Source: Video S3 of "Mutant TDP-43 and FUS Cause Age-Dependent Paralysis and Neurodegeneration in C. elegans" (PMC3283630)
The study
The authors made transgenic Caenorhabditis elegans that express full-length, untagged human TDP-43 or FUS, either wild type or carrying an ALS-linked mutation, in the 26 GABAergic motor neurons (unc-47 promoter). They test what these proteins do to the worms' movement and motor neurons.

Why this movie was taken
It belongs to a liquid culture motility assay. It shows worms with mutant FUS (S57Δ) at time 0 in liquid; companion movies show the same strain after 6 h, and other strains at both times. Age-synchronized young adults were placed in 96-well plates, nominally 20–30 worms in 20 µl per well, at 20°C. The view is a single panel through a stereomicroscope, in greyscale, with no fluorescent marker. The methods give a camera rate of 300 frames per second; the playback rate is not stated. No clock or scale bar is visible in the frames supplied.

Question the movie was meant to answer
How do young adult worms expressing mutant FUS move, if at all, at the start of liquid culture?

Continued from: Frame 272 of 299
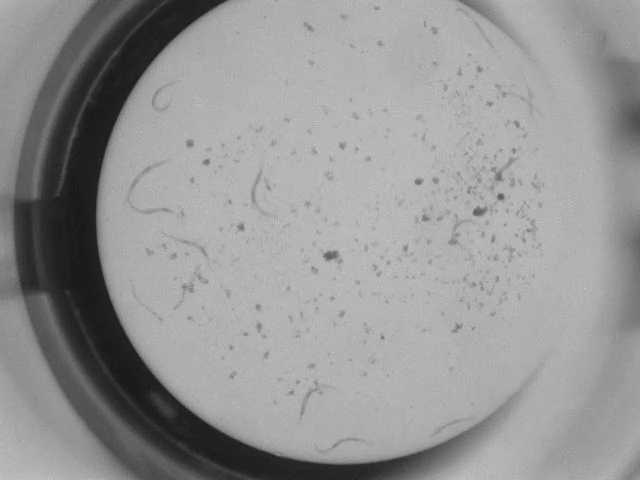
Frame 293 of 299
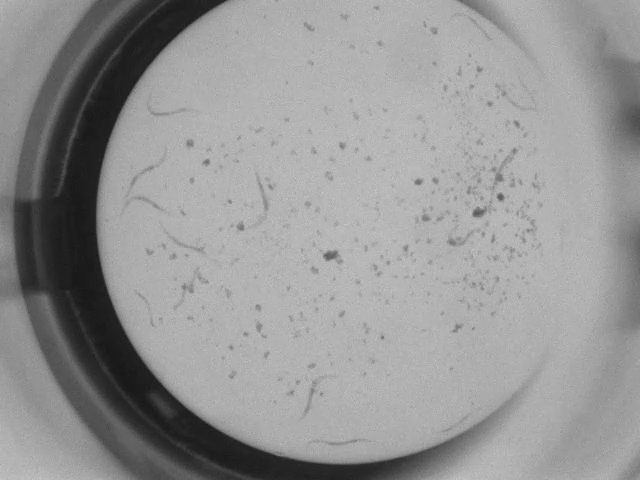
The formerly coiled worm makes another two-sided cycle, so the circuit that once held a coil now alternates repeatedly, though still more slowly than its neighbours. Its body straightens with almost no opposite curve, arches again by frame 283, passes the bend to its lower-right end by 289, then takes a shallow opposite curve by 293. This cycle lasts about 19 frames, and the weaker side still varies. The mid-well worm and the worm above the coiler repeat their postures every 14 frames. The top worm opens its near-closed C, reverses and forms another U in about 16; these deep bends also swing its body round, so its leading end now lies to the right.

The paused bottom-wall worm does not rebound into brisk swimming; its counter-bend slowly spreads until its body is almost flat or slightly reversed. Weak or slowly shifting cholinergic drive, reduced inhibition or the wall could explain this. The lively bottom worm folds into a deep C and releases it within about ten frames.

Near the end, most clearly visible FUS S57Δ animals therefore still swim without obvious slowing, leaving D-type inhibition plausible but unmeasured.

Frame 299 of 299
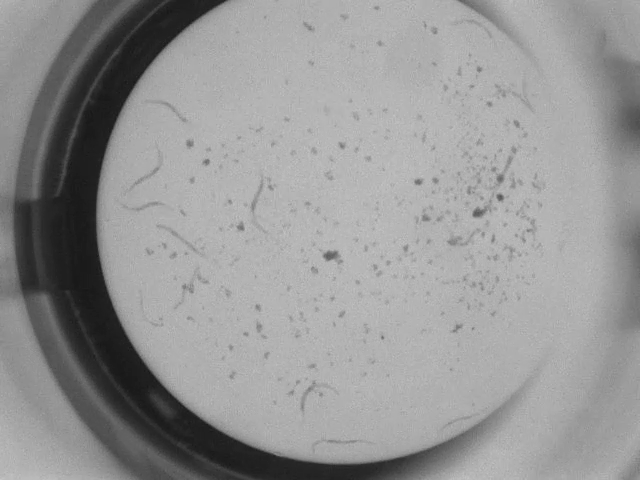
The swimming circuits are still alternating as the movie ends. The mid-well worm swings its lower end across by about frame 297, and the opposite curve then forms above it. The worm above the former coiler reverses again from its left end. Both take about six frames, matching their earlier half-cycles. A faint worm lower along the left wall also flips its curve, while the slow left-wall worm only bends its upper end further.

The top worm loses its left hook as a new bend appears at its right end and moves inward. That is the same leading end as before, carried round by its last deep turns, so its waves still run in one direction and it need not be swimming backward. The paused bottom-wall worm now hooks its left end down from a shallow U, so its circuit can start a second reversal.

At time 0, most clearly visible FUS S57Δ worms therefore swim in coordinated waves, with pauses and slow individuals. Their GABAergic neurons probably still inhibit muscle to some degree, but a mild defect, or one developing over hours, needs controls and the 6 h movie.

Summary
In liquid, *C. elegans* swims by contracting body-wall muscle on alternate sides. Cholinergic motor neurons drive contraction, while GABAergic D-type neurons, here meant to carry FUS S57Δ, help relax the opposite side. Most clearly visible worms swam throughout. Bends travelled in order along the body, and the fastest worms cycled steadily about every 13–15 frames, with no slowing by frame 299. The fastest non-transgenic N2 worms in the companion movie take 14–16 frames. If the videos play at about 30 frames per second, that is roughly two cycles per second, but the true rate is not stated.

Individuals differed. One worm closed into a coil around a clump of particles by about frame 82, held it for some three of its neighbours' cycles and opened from about 125 to 134. It then held an arch from about 151 to 188, and from about 205 bent rhythmically every 17–19 frames, more deeply to one side. A left-wall worm needed about 22–45 frames per reversal, and a bottom-wall worm held an arch for about 50 frames before slowly counter-bending from 269. Most deep bends proved reversible.

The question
Young adults expressing mutant FUS do move at time 0: most clearly visible worms swim by coordinated, alternating bends, with some slow, pausing or coiling individuals. Frames 1–55 rule out general paralysis, frames 208–229 and 253 show repeated reversals and bend propagation, and frames 272–299 show swimming continuing to the end.

The companion movies help judge how well. The best swimmers match the N2 worms and those with wild-type FUS (about 13–18 frames) or GFP alone (about 14–19). Losing GABA transmission lowers swimming frequency (PMC7986531), so in these individuals inhibition is probably largely working. In the 6 h movie of the same strain, none of the 11 worms that could be followed kept this tempo: a few cycled in about 19–30 frames and most held nearly fixed postures. The contrast fits a defect that develops in liquid, but each condition is one well, the worms are not the same individuals, and faint worms near walls and particles could not all be scored. A mild defect at time 0 cannot be excluded, and swimming does not measure GABA release.

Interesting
First, the coiling worm returned from a long one-sided contraction to slower, partly biased alternation. Its coil enclosed particles, and near frames 30–50 it had held a deep bend to the other side against a nearby clump, so contact is a good candidate; a prolonged turn or weak inhibition could also explain it. The behaviour is clear; its cause is uncertain. Coil frequency and duration could be compared with wild-type FUS and non-transgenic worms in clean wells, alongside calcium imaging of D-type neurons.

Second, tempo differed widely within one strain. Slow individuals also appear in the wild-type FUS well at time 0, so this variation need not be a mutant FUS effect. Wall contact, brief pauses or unequal transgene expression could each contribute. Tracking isolated worms away from walls, then staining each for FUS, would test it.

Third, the top worm looked nearly straight in four spells, near frames 54–75, 109–129, 171–186 and 230–243, about 60 frames apart. In the last two its outline shortened at intervals close to half a swimming cycle. A worm rolling about its long axis while still swimming explains this better than a GABA-deficient "shrinker" contraction, with fairly high confidence, and an N2 worm shows a similar straight spell. Two-angle imaging with body-length measurement would settle it. A touch test against *unc-25* mutants would need to compare size and duration, because wild-type worms also shrink after harsh touch (PMC7986531).

